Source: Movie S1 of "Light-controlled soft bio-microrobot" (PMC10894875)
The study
The authors work with living cells of the single-celled, flagellated, photosensitive alga Euglena gracilis, which they call "Ebots". They shine blue LED light (centre wavelength 450 nm) on the whole field of view and examine how the cells move and what shape they take, with a view to using them as soft microrobots.

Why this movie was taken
It is part of the description of swimming at different light intensities. After a title card, three microscope panels are shown side by side: low (left), medium (middle) and high (right) intensity light. The text gives about 100, 1000 and 3000 lx as examples of these levels. No genetic change or fluorescent marker is mentioned for this movie. The cells are about 50 µm long and 9 µm wide. Blue lines are trajectories drawn by the authors; red words are the authors' own labels. A blue tint probably reflects the LED light, but this and the on/off timing are not stated. Scale bar 50 µm. No clock is printed in the frames seen, and the frame interval is not given.

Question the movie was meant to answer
How does a cell swim, and what path does it take, at each of the three light intensities?

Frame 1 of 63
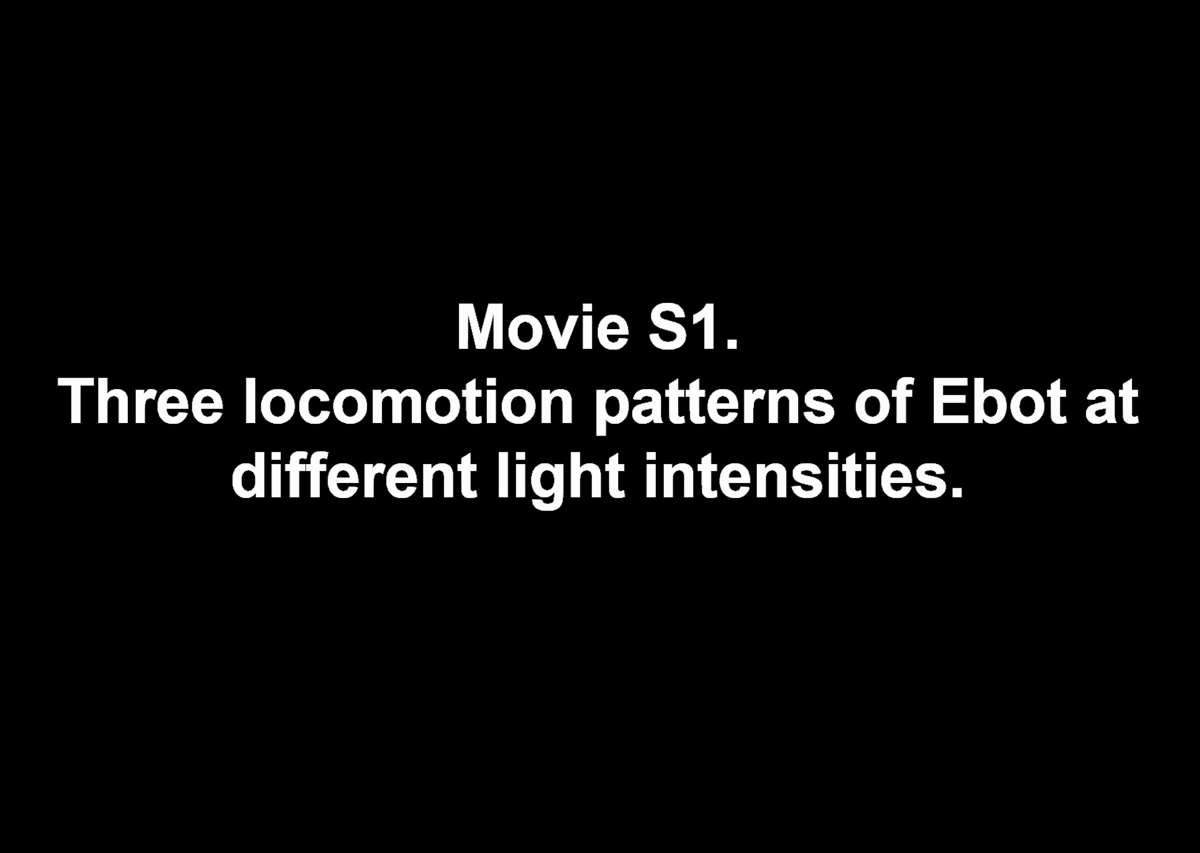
Euglena gracilis swims by beating one long flagellum, which emerges from a pocket at the cell's front end and pulls the spindle-shaped body forward while it rolls about its long axis, so the path is normally a narrow helix. From other work, the light sensor is the paraxonemal body, a swelling near the flagellar base packed with photoactivated adenylyl cyclase. Blue light excites the flavin in this enzyme, which then makes cAMP, and the cAMP is thought to alter the flagellar beat and so steer the cell. The nearby pigmented eyespot shades the sensor once per roll, which can turn a light's direction into a rhythmic signal. Beneath the membrane, sliding pellicle strips allow the body to bend and round up, and chloroplasts give the cell a reason to seek moderate light yet avoid excess.

The 450 nm light suits this sensor and covers the whole field, so the experiment mainly varies how strongly the sensor is driven rather than offering a lit place to swim toward. It asks whether flagellar steering, and perhaps body shape, changes across three intensities.

No cell is visible yet: this frame is a title card announcing three locomotion patterns, so it gives no evidence of the cells' starting state.

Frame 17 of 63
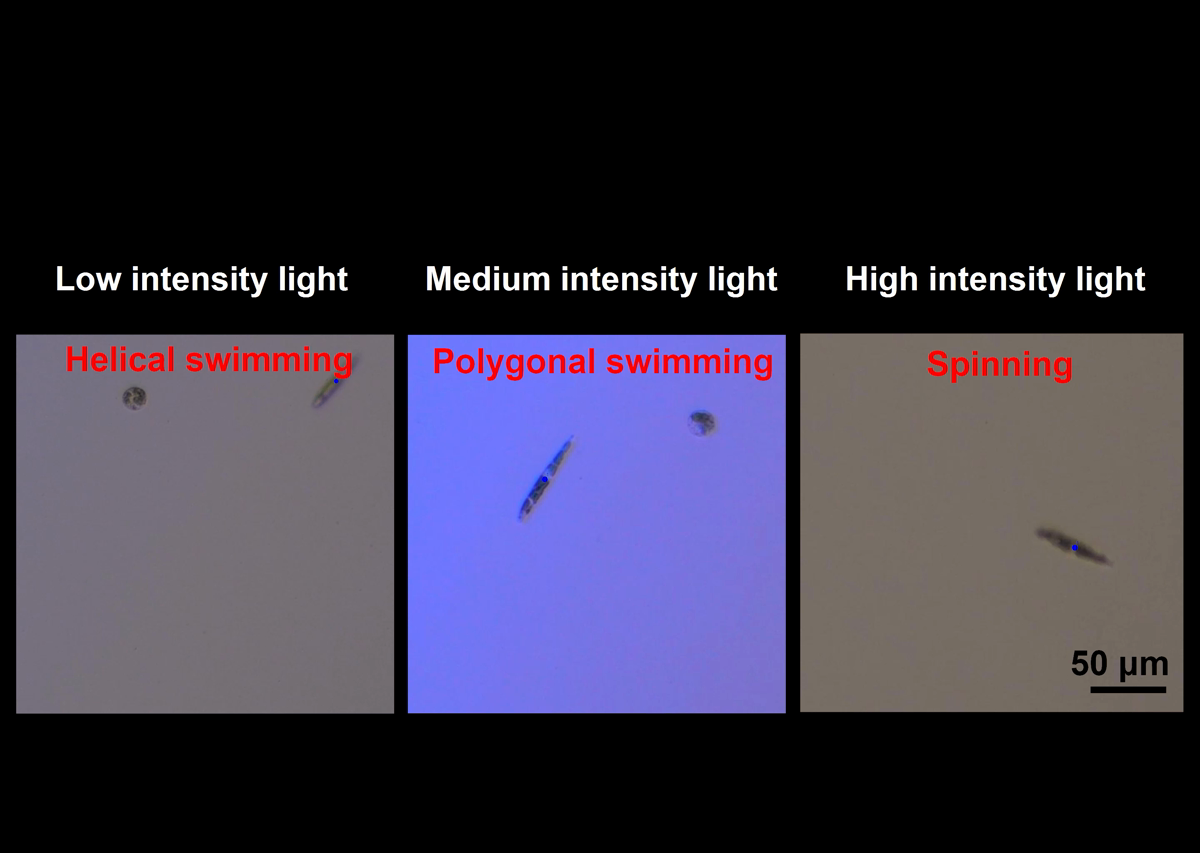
All three tracked Euglena begin in the extended spindle form used for swimming, so even the cell assigned to high light has not rounded up here. They measure very roughly 45-65 µm by the scale bar. In the medium-light cell, dark patches that are probably chloroplasts pack both halves around a clear mid-body region, perhaps the nucleus. The flagellum is not resolved, so its beat must be inferred from the path.

Each track is still a single dot, so helical, polygonal and spinning are so far only the authors' labels. Only the medium-light field is strongly blue, so the LED may not yet be on in the high-light panel and this could be its pre-stimulus state.

Untracked neighbours in the low- and medium-light panels are discs about 16-19 µm across, too wide for 9 µm spindles seen end-on. A sphere that size holds about a spindle's volume or somewhat more, so these cells have probably rounded up by pellicle sliding. Their presence at low light means rounding alone cannot be read as a strong-light response.

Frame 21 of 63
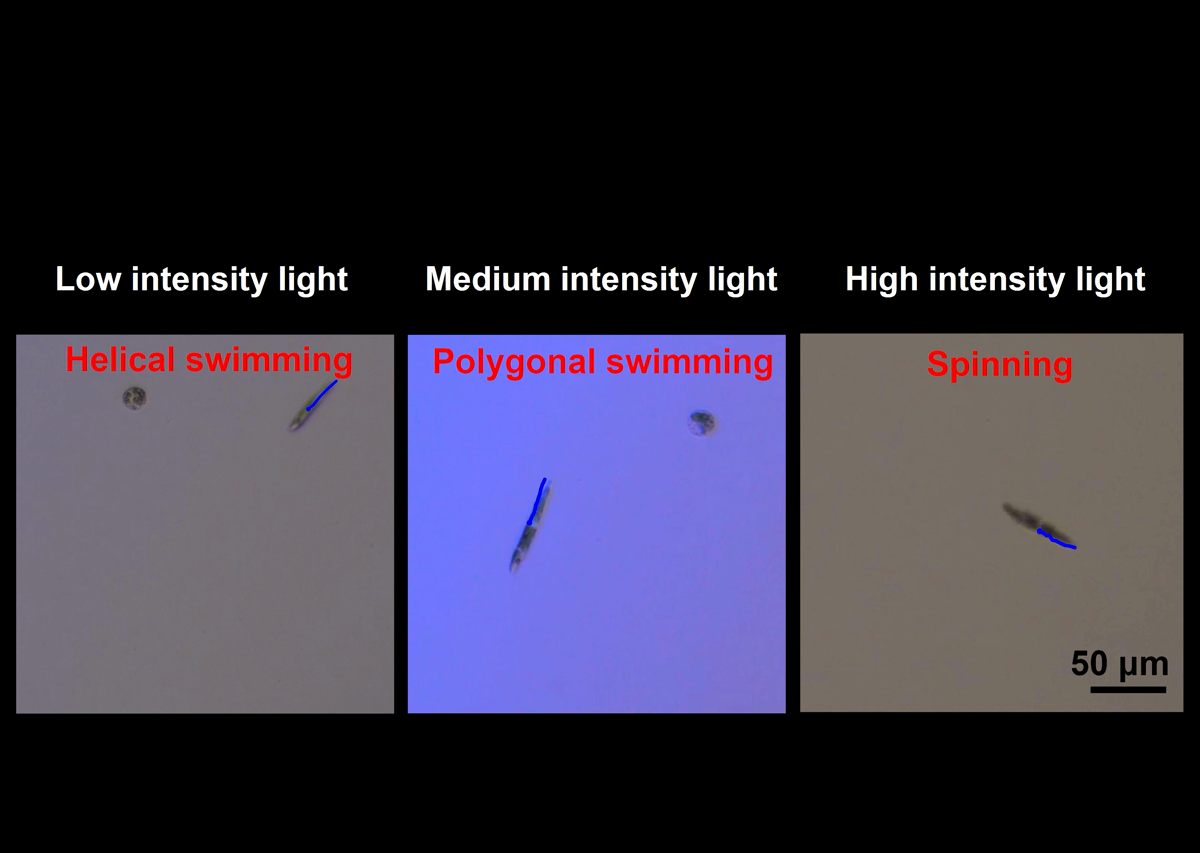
All three Euglena are swimming forward as extended spindles, though not equally far: the low-light cell advances about 23 µm, the high-light cell about 28 µm and the medium-light cell about 34 µm. In each, the more tapered end trails, as expected if the flagellum at the blunter front end is pulling. The cell assigned medium light is the fastest here, so brighter light gives no sign yet of suppressing propulsion, though this assumes the panels play at the same rate.

The medium-light cell swings its long axis by about 15-20° and then partly back, while its midpoint follows only a gentle curve. This is probably the wobble of a body rolling along a helix, since the asymmetric beat pushes the front sideways as well as forward; a sustained polygonal turn would not reverse so soon. The low-light cell holds a nearly straight course.

The cell labelled spinning is still translating along a slight arc in an untinted field, which fits a pre-stimulus period. The rounded neighbours stay in place, so they are not swimming effectively.

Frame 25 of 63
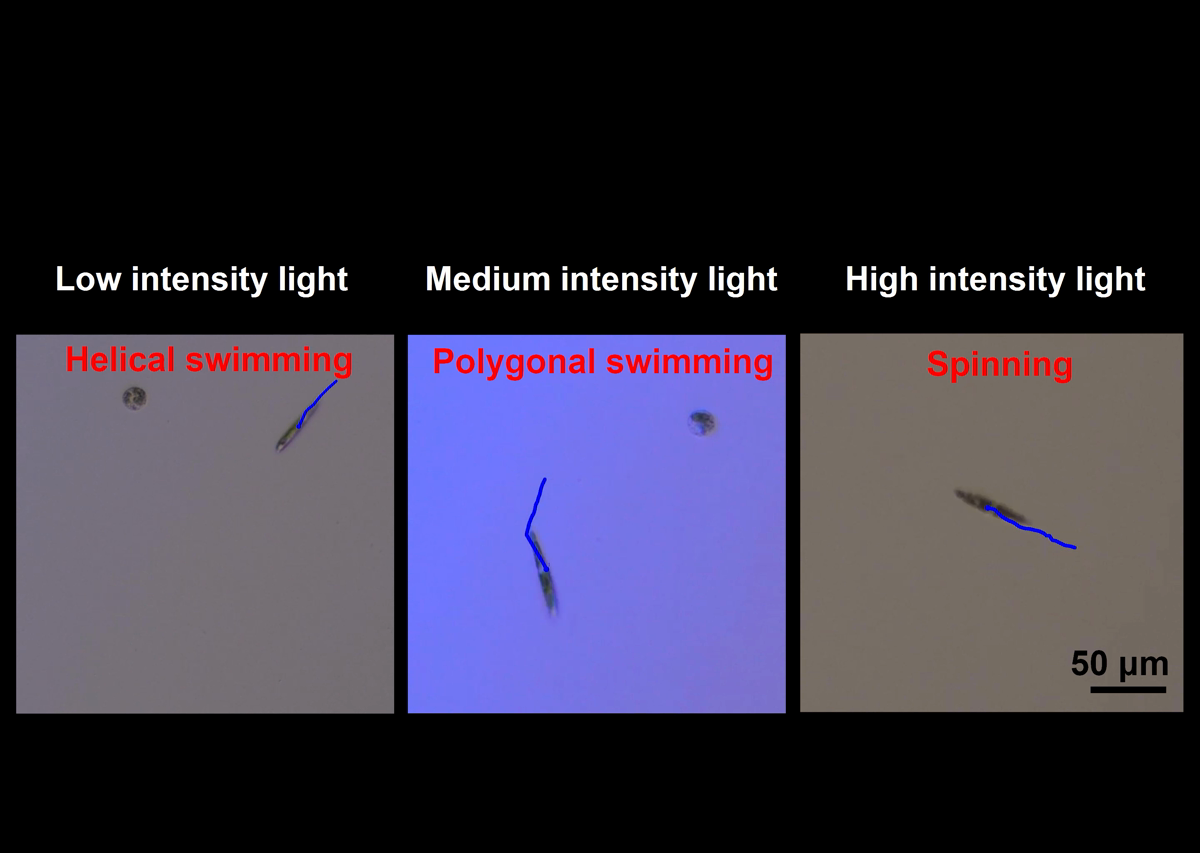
The medium-light Euglena has made its first real turn. Its front swings to one side while its tapered tail swings to the other, so the long axis rotates about 45° around mid-body before easing back slightly, and the cell then swims on along the new heading. The turn is larger than the earlier wobble and redirects the path, so my helical-wobble reading no longer covers this cell's motion. A flagellum beating more sideways for part of a roll, perhaps under light-driven cAMP, could produce it. One corner is not yet a polygon, and because the track marker paused mid-turn, the drawn corner looks sharper than the body's own rotation.

The low-light cell advances about 16 µm, roughly two-thirds of its previous distance, with its axis steady to a few degrees. Either its stroke weakened a little or part of its helix points out of the focal plane. The high-light cell still swims forward, about 32 µm, in an untinted field. Its axis rocks by about 10° and back, and together with the wavy track this fits rolling along a helix, not spinning in place.

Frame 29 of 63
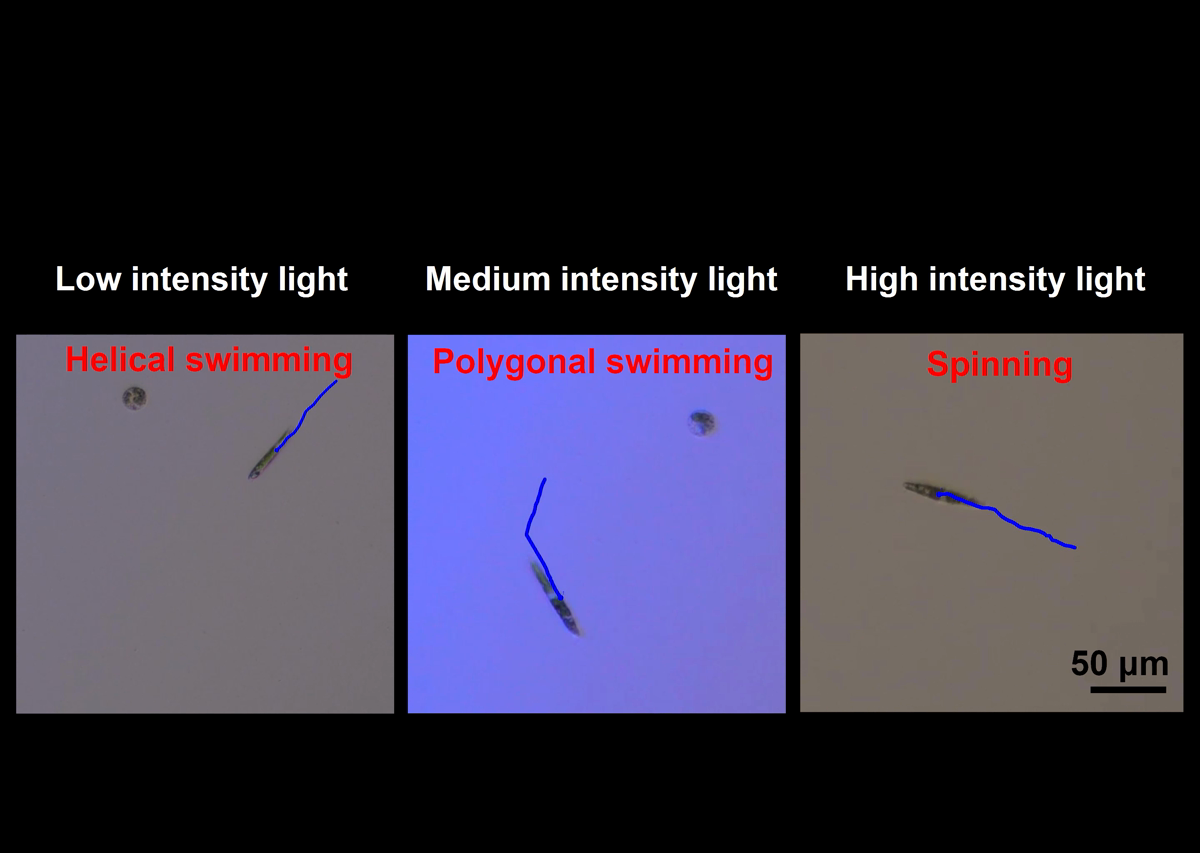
The medium-light Euglena keeps swimming forward, about 20 µm, while its body swings in bursts. Its axis first eases back a few degrees, then rotates roughly 20-25° in the same sense as the first turn. The midpoint's course hardly bends, so this is not yet a second corner. The front comes into sharper focus and the rear blurs, so the body is probably also pitching as it rolls, and part of the swing may be helical wobble. If the path follows the new axis, a strong sideways beat once per roll would explain stepwise turning.

The low-light cell covers about 26 µm on a gently wavy path, so its earlier slowing was not lasting. The high-light cell advances about 35 µm, and its axis rocks by about 10° at intervals of roughly four frames. Its internal pattern comes back into view at about the same interval, as expected if each rock is one roll of the body along a helix. Its field remains untinted and it is not spinning.

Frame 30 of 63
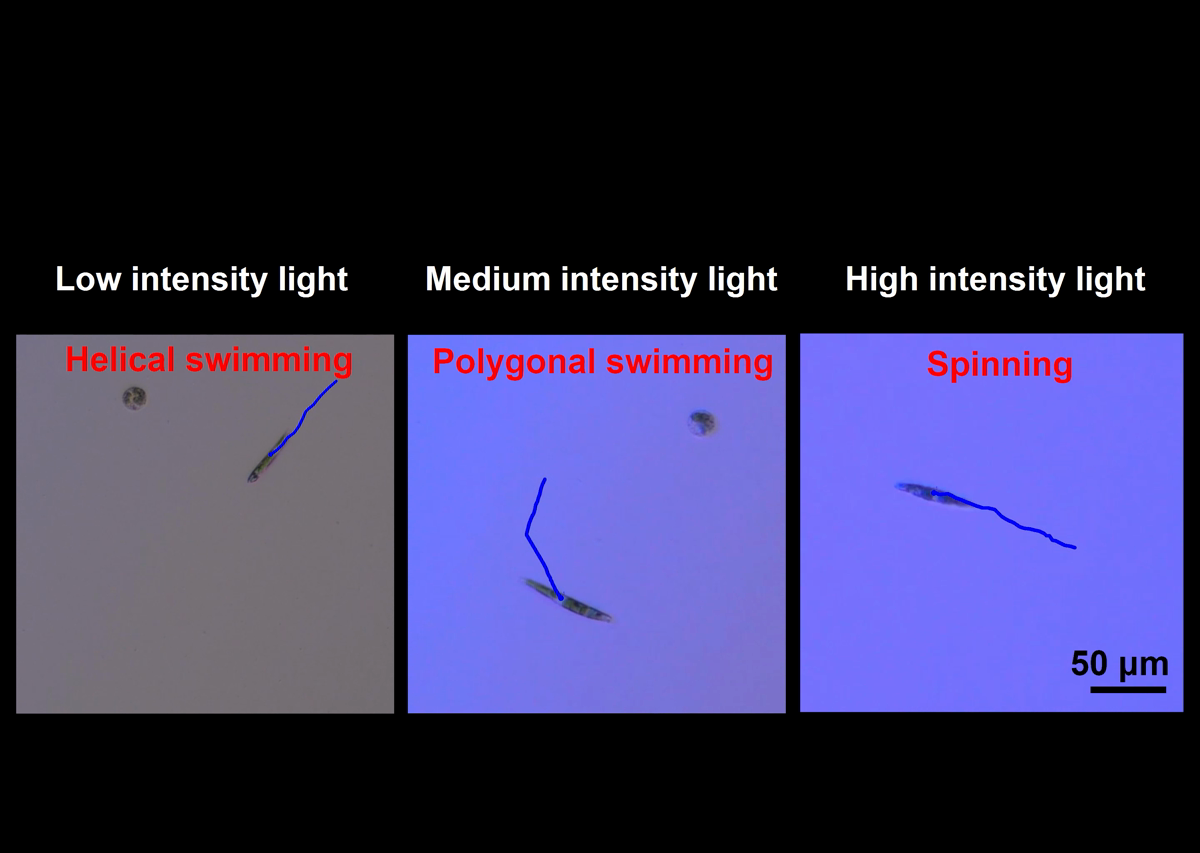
The high-light Euglena has probably just received its blue stimulus: its field turns strongly blue for the first time, which supports reading the earlier track as a pre-stimulus run. The cell has not visibly responded. It remains an extended spindle on nearly the same heading and advances roughly 4-5 µm, so helical swimming was its baseline. Photoactivated cyclase may already be making cAMP, since blue light raises cAMP within 100-200 milliseconds in other work [PMC13024336], but no change in flagellar steering shows yet.

The medium-light cell makes a second sharp turn, its axis rotating about 30° in the same sense as the first while its midpoint moves about 8 µm. Its front sweeps roughly one and a half times as far as its rear and the body bows slightly, as expected if the flagellum pulls the front sideways. This continues the swing seen before and makes helical wobble a weaker explanation, though a new straight run must follow to complete the corner.

The low-light cell swims on a few micrometres without turning.

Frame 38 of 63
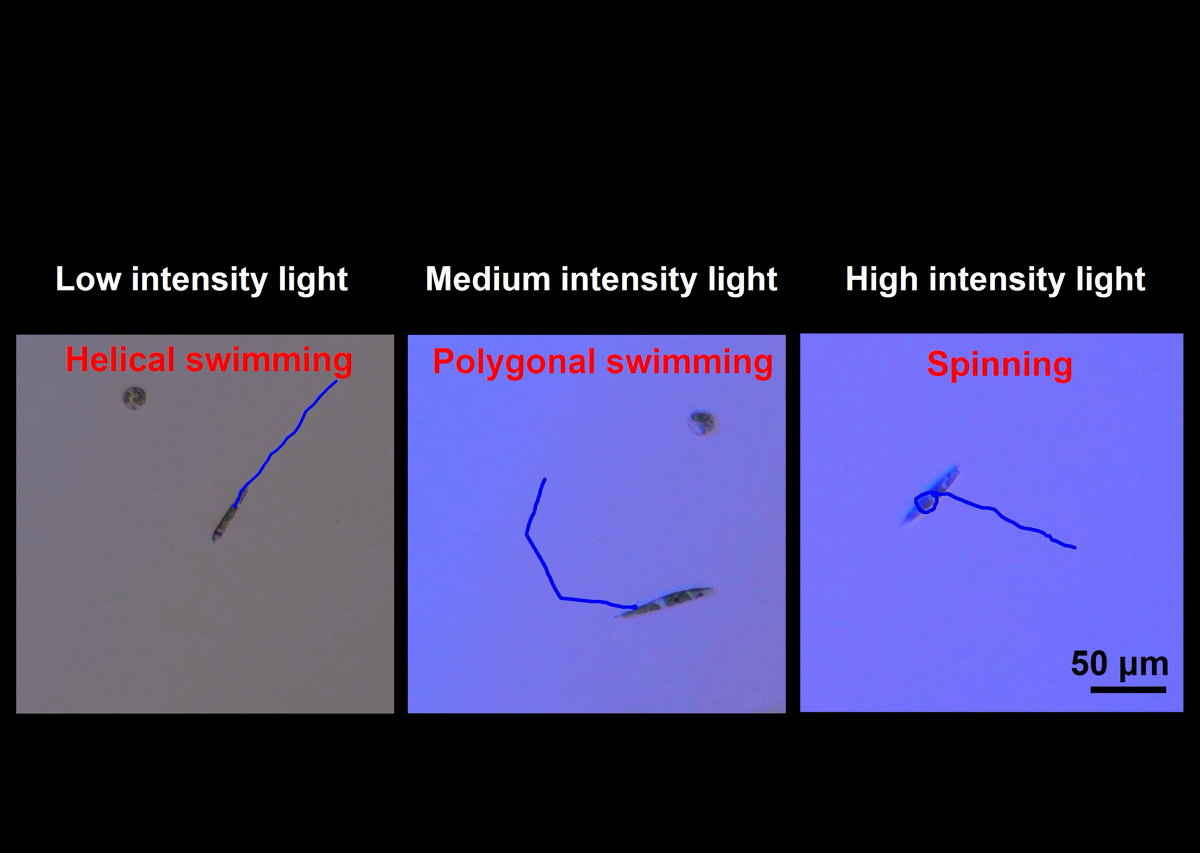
The high-light Euglena has switched from swimming forward to spinning. One frame after the tint appeared it was still on its old heading; one frame later its axis had swung about 44°, so the response began within about two frames. By now its long axis has rotated roughly 240° in one sense, and its midpoint traces a nearly closed loop about 15 µm across, so it goes almost nowhere. The body stays an extended spindle, so rounding up is not what halted it. The flagellum is probably now beating persistently sideways, driven by the cyclase's cAMP; a cell stuck by one tip would instead pivot about that end. Staying put may keep it from running deeper into harmful light, although in other work cells rotating on the spot failed to escape a lit area [PMC5325543].

The medium-light cell completes its second corner with a run of about 40 µm, then turns a third time by about 35° in the same sense and is already swimming along the new heading. This strengthens the turn-and-run reading. Other work attributes such polygons to beat switching between forward and turning modes [PMC11588070], so the two cells may differ in how long the turning beat lasts.

The low-light cell swims about 45 µm nearly straight, without any comparable turn.

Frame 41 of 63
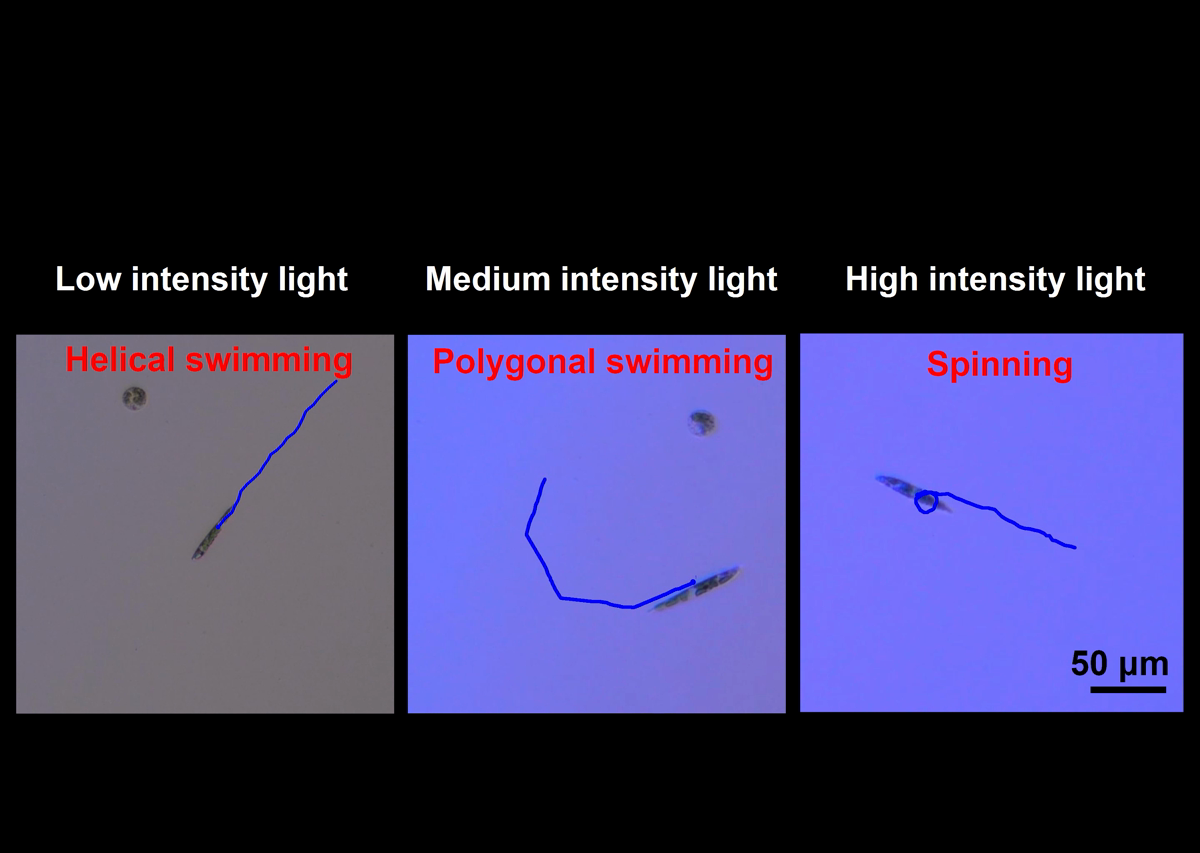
The high-light Euglena sustains its turning mode. Its spindle rotates roughly another 110° in the same sense, bringing the axis back to about its incoming direction, close to one full revolution since the light came on. Rotation slows in the last frame, and the midpoint lies about 10 µm from the loop's centre, only a few micrometres outside the drawn ring, so a little forward pull probably survives beside the sideways beat. No rounding accompanies the spin.

The medium-light cell runs about 23 µm along the heading set by its third turn, roughly 35° from the previous edge, which completes that corner. Its axis holds steady, then swings about 8° further. Three same-sense corners fit repeated, brief turning beats, whereas strong light seems to prolong that beat; cAMP level could set this, but the movie does not measure it. The track marker jumped forward along the body, exaggerating the new edge's length.

The low-light cell covers about 15 µm at its earlier pace, rocking only a few degrees and not turning.

